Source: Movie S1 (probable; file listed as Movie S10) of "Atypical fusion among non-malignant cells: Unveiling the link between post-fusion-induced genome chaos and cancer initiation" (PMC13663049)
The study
The authors co-culture M13SV1 human breast epithelial cells carrying H2B-GFP or H2B-mCherry, select double-labelled hybrid clones formed by spontaneous fusion, and follow their division, DNA content, nuclear shape and gene expression over early and late passages.

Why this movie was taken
It is part of the high-resolution 3D live imaging of hybrid-cell mitosis. Hybrid cells (clone and passage not stated) were synchronised by double thymidine block. H2B-GFP and H2B-mCherry label chromatin, here apparently the solid red, orange and yellow surfaces; what the different surface colours mean is not stated. Tubulin Tracker Deep Red labels microtubules, presumably the magenta/purple haze. Confocal z-stacks (63x, 0.25 µm slices) were deconvolved and rendered in 3D. Single panel; scale bar 10 µm, XYZ axes at lower right. Frame interval not given.

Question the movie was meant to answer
How are the chromosomes and microtubules arranged as a hybrid cell goes through mitosis, and how is the chromatin distributed?

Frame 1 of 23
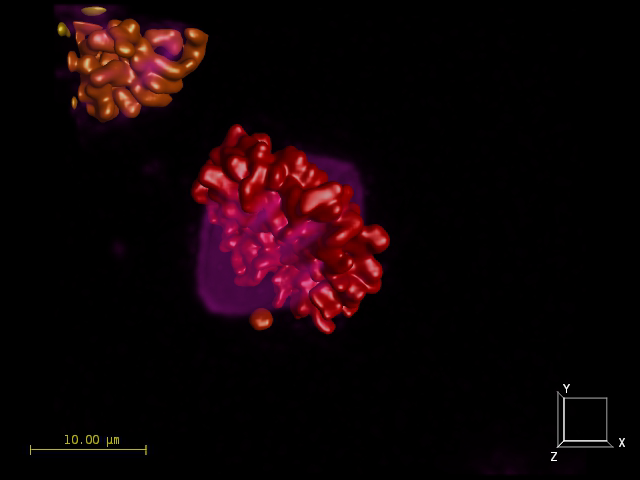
The system is a breast epithelial hybrid, formed when two M13SV1 cells fused, now trying to divide a combined genome. Histone H2B packages the DNA, so the H2B reporters outline the chromosomes, while Tubulin Tracker reports the microtubules that capture kinetochores and pull sister chromatids apart. Fusion can bring in surplus chromosomes and centrosomes, which in other cells favours multipolar spindles and missegregation. The movie asks whether this cell builds an orderly spindle and how its chromatin is distributed.

The central cell is already in mitosis: its chromatin is condensed into short, stubby arms packed in a broad band roughly 20 µm long, and tubulin extends from both faces of it. This fits a bipolar spindle in late prometaphase or metaphase, with the plate seen obliquely. The part that looks paler is probably chromatin seen through tubulin, though two sets just beginning to separate cannot be excluded. A chromatin body of about 2 µm lies apart, beside the spindle; it could be an unaligned chromosome, a micronucleus or a fragment. The neighbouring cell, cut by the edge of the volume, has thick, coiled chromatin without an evident plate, possibly prophase or prometaphase, but its stage is uncertain.

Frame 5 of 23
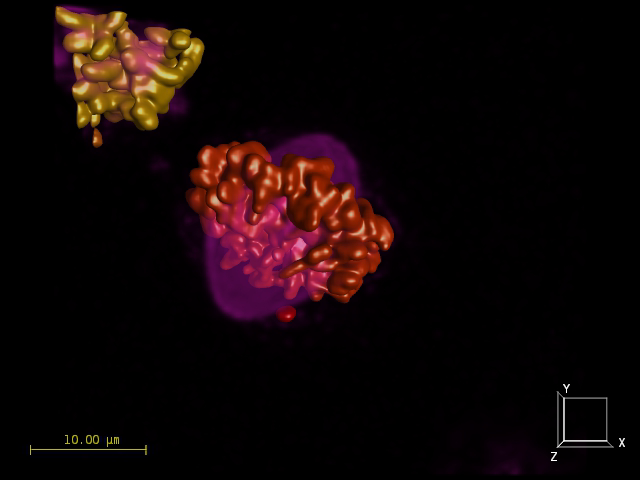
The hybrid cell is turning its spindle while holding its chromosomes at the equator. The chromatin band, the tubulin on both sides and the small chromatin body beside them all swing the same way by roughly 15–20°, while the neighbouring cell keeps its orientation, so this is not a change of viewpoint. In other epithelia, dynein at the cortex pulls on astral microtubules to turn the spindle, and that is probably the cause here, though rotation of the whole rounded cell would look similar.

The tubulin body keeps about the same length, and the chromatin still forms one connected, ring-like array with tubulin visible through its middle. This makes the separating sets considered earlier less likely and favours late prometaphase or metaphase, with chromosome arms splayed around the spindle. The small body has not joined the plate, so it may lack a working kinetochore attachment, or be a micronucleus or fragment. The neighbour's chromatin remains condensed, without a clear plate.

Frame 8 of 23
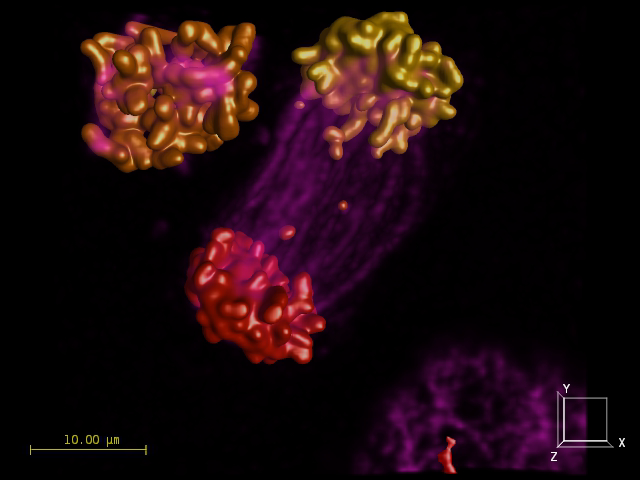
The hybrid cell has entered anaphase and pulled its chromosomes into two sets. The plate first gives way to a broad, open array of separate arms, which may already be two overlapping sets at anaphase onset, and one frame later the sets are clearly apart. Their centres lie roughly 15 µm and then about 22 µm apart in projection. Separase cutting of cohesin probably triggered the split. The compact spindle tubulin gives way to long, parallel bundles between the sets, as expected of a central spindle whose sliding microtubules push the poles apart.

Segregation is bipolar, with no third chromatin mass, but not clean. Several trailing arms and detached pieces lie between the sets just after the split. Most then rejoin, leaving a few small bodies; the authors present this recording as lagging chromosomes, though fragments or thin bridges below the surface threshold would look similar. The earlier outlying body was still beside the near pole, as two joined lobes, when the plate opened; it is no longer distinguishable, probably engulfed or hidden by the nearer set. The surface colours change even in the undivided neighbour, so they cannot show parental chromatin sorting.

The neighbour's chromatin, now more fully in view, surrounds central tubulin, favouring prometaphase.

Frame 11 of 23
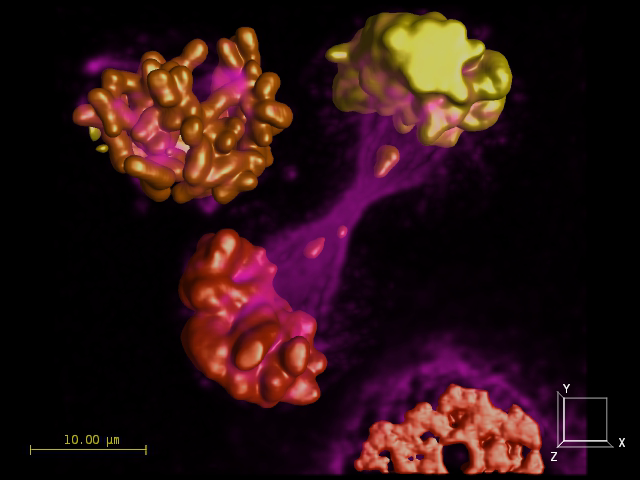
The hybrid cell has moved into telophase and cytokinesis. Within about one frame its broad central spindle is cinched to a waist roughly 2 µm wide midway between the sets, then changes little. This implies a furrow squeezing the microtubules together, probably by RhoA-driven actomyosin contraction, although the membrane is unlabelled. The sets keep moving apart, more slowly, from about 22 to 26 µm.

Meanwhile their separate arms merge into smooth, swollen lobes, as expected when chromosomes cluster and begin to decondense. The neighbour's arms stay crisp, arguing against a general loss of resolution.

Chromatin remains in the intercellular bridge: a small body at the waist, another near one set, and a larger piece that was a protrusion of the other set until it separated. Their elongation along the bridge suggests stretched laggards or parts of a thin, undetected chromatin bridge; in HeLa cells under replication stress, both kinds of chromatin gave rise to micronuclei (PMC2851613). A speck under 1 µm beside the bridge comes and goes and is too small to interpret.

The neighbour shows two tubulin concentrations on opposite sides of its chromosomes, suggesting a bipolar prometaphase spindle. The third cell's perforated chromatin, coming into view, is probably an interphase nucleus.

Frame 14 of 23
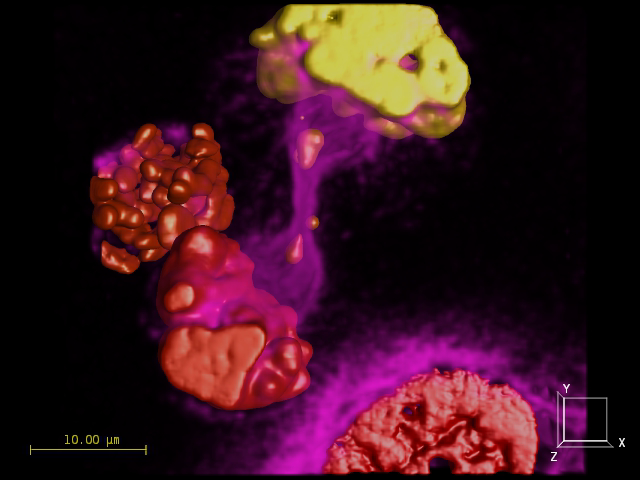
The daughters are maturing their intercellular bridge while their chromatin coalesces into nuclei. The microtubules, previously pinched at one short waist, now form a parallel bundle roughly 2 µm wide and several micrometres long. This fits continued furrow closure and antiparallel crosslinking, probably by PRC1 and centralspindlin, but no midbody can be identified. The sets have stopped separating: they peaked near 26 µm and now hold near 25 µm as the far daughter shifts and the bridge swings, so anaphase elongation is probably finished.

The chromatin masses keep fusing into continuous lobes. Their flat faces are cuts by the volume boundary; the small holes there could be early nucleolar spaces, but this is a guess. Three chromatin bodies persist in or along the bridge without rejoining either set, and a fourth, about 1 µm across, now shows against the side of the largest. Other work finds that chromatin left in the bridge delays abscission through an Aurora B-dependent checkpoint (PMC8699595), so a delay is plausible here.

The neighbour's chromosomes stay condensed as they move toward the nearer daughter. Their array looks smaller, through compaction, turning or clipping; no plate is evident. The third cell's dense surrounding microtubules, now more fully in view, support interphase.

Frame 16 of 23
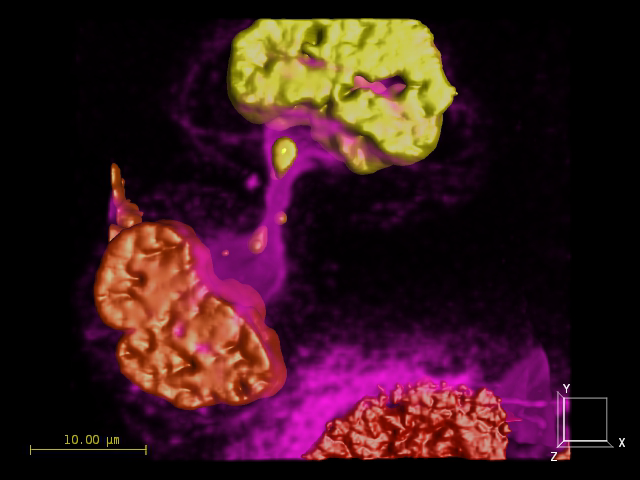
The daughters are rebuilding interphase architecture while still joined. Their chromatin now forms broad two-lobed masses whose cut faces are patchy rather than solid, as expected when chromosomes decondense unevenly inside re-forming nuclei. This is only partial support, because the undivided third nucleus also looks rougher and more of each daughter is cut open by the volume boundary. Faint curved microtubules now run around the far daughter's outer side, suggesting a regrowing cytoplasmic array.

The opening in the far nucleus has widened to a cleft of several micrometres with tubulin signal in or behind it. That weakens my earlier nucleolar guess and favours a gap between incompletely joined chromosome groups, unless the cut has only moved to a deeper level.

The tubulin bundle persists at about 2 µm wide, with the sets about 24 µm apart, so abscission has not visibly occurred. The three main chromatin bodies remain along it. The largest keeps its size, about 4 by 2 µm, and has not rejoined the far set, so it could become a micronucleus; its flattened face suggests that the volume boundary has begun to cut it too. The small fourth body stays at its side. A new speck beside them is too small to interpret. The neighbour has mostly left the volume, so its mitotic outcome is unknown.

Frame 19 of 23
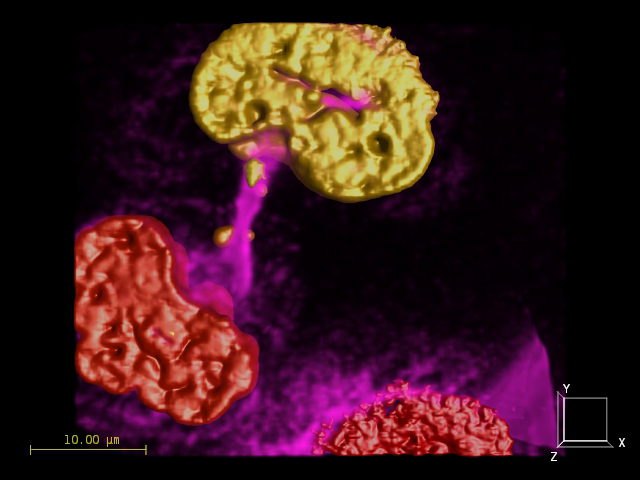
The daughters are clearing central-spindle microtubules and continuing to rebuild nuclei while joined. The microtubule fan beside the near daughter collapses from about 7–8 µm across to a narrow bundle, and the bridge tightens from about 2 to 1.7 µm. Granular tubulin lies around the near daughter where the fan withdraws, which suggests a cytoplasmic array. Abscission is still not visible.

The visible part of the far nucleus grows by nearly a third, partly because more of it enters the volume, while the near nucleus stays about the same, so nuclear expansion by import is not clearly shown. Rounded pits up to about 2 µm wide become distinct in the far nucleus and persist over the last two frames; they are probably chromatin-poor spaces where nucleoli are re-forming. The far nucleus's separate cleft narrows into a seam with tubulin signal, suggesting that its lobes are closing around remaining microtubules, unless these lie behind it.

Three main chromatin bodies remain. The teardrop nearest the near daughter, earlier within the fan, now sits outside the bundle with its tip toward it. The largest becomes smaller and irregular, but its flat face suggests slicing by the volume boundary rather than breakage, and the small piece beside it was already there before it shrank.

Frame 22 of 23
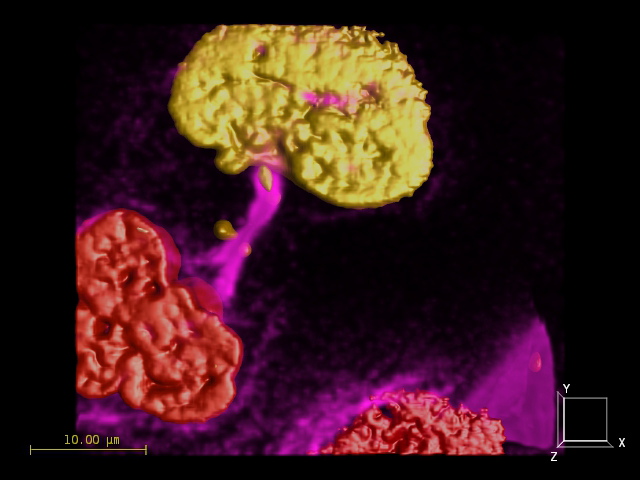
The daughters remain joined by a microtubule bridge while their nuclei settle into lobed shapes. The bundle stays roughly 1.5–2 µm wide but bends and swings as the daughters shift, and it now fans into strands beside the near nucleus. The sets lie about 23 µm apart, and abscission is still not visible.

The far nucleus's seam keeps narrowing, leaving patchy tubulin signal, while a knob of about 2 µm becomes distinct next to the bridge. The near nucleus keeps its lobes, with a somewhat deeper notch on its outer edge. Both shapes suggest uneven joining of chromosome groups, perhaps around remaining microtubules, although a moving cut through the far nucleus could also close the seam.

The far nucleus's large pits fade while similar pits become distinct in the near nucleus. A shifting cut explains both, so the nucleolar reading stays possible but unproven. Diffuse tubulin declines around the third cell, probably as it leaves the volume, but persists around the near daughter, in keeping with a cytoplasmic array.

Three main chromatin bodies persist, with the small fourth beside the one nearest the far nucleus. That one is now a smooth sliver along the bridge, probably the uncut remainder of the larger body. Another tapers toward the bundle, perhaps tethered by undetected chromatin.

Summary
The hybrid divides its combined genome by capturing chromosomes on a bipolar microtubule spindle, separating them, and then reshaping the spindle into a bridge between the daughters. The recording is the authors' Movie S1, captioned as showing lagging chromosomes in a hybrid mitosis. The frame interval is not given, so times are frame numbers.

In frames 1–5 the condensed chromosomes form a ring-like band across the spindle, in late prometaphase or metaphase, and the whole assembly turns by 15–20°. The chromosomes spread into an open array in frame 6, probably at anaphase onset. By frame 8 the cell is in anaphase: two sets lie about 22 µm apart, joined by parallel central-spindle microtubules. From frame 9 these are cinched to a narrow waist, implying furrowing, probably by actomyosin contraction. The sets peak near 26 µm in frames 11–12, then lie slightly closer, near 23 µm by frame 22.

From frames 11 to 22 chromosome arms merge into lobed nuclei, as expected of telophase decondensation, while the spindle remnant beside the near daughter collapses and the bridge narrows to 1.5–2 µm. Small chromatin bodies persist in and beside it. Abscission is not visible by frame 22.

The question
The movie answers partly. It clearly shows one hybrid mitosis with two-way segregation: an equatorial chromosome array between two tubulin masses (frames 1–5), two chromatin sets joined by a central spindle (frame 8), and a microtubule bridge between lobed daughter nuclei (frames 14–22). No third set or multipolar spindle appears in this cell.

Segregation is imperfect, because chromatin remains between the sets from frame 7 onward. Whether the daughters received equal genomes cannot be judged: individual chromosomes are not identified, and the volume boundary clips both nuclei. Surface colours change within one undivided cell, so they say nothing about parental chromatin sorting. One cell cannot represent the clone.

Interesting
1. Chromatin bodies persist in or near the bridge: three main ones (frames 11–22) and a smaller fourth (from frame 14). The authors call them lagging chromosomes; acentric fragments or parts of an undetected bridge would look alike. In HeLa cells both lagging chromatids and bridges gave micronuclei (PMC2851613), and chromatin in the bridge can delay abscission (PMC8699595); neither outcome is seen here. Persistence is clear; identity is uncertain. The largest body's shrinkage after frame 18 is probably clipping, not breakage. Raw H2B images, live centromere labelling, and fixed staining for γH2AX and PICH would help, with imaging through abscission.

2. The far nucleus has a cleft with tubulin signal that narrows from frame 16 to 22, and both nuclei stay lobed. Chromosome groups may be enclosed unevenly around leftover microtubules; in other cells BAF keeps membranes on the surface of the chromosome mass (PMC7289584). Confidence is low, because tubulin may lie behind the cleft and the cut through the nucleus moves. Orthogonal sections with lamin B1 and BAF labelling would test this.

3. The neighbour keeps condensed chromosomes without an evident plate from frame 1 to 14, while the central hybrid goes from an equatorial array to telophase. A checkpoint-dependent delay is possible, but confidence is low: entry times are unknown and the cell leaves the volume. Wider, timed imaging with Mad2 or centrosome markers, and Mps1 inhibition, would test it.

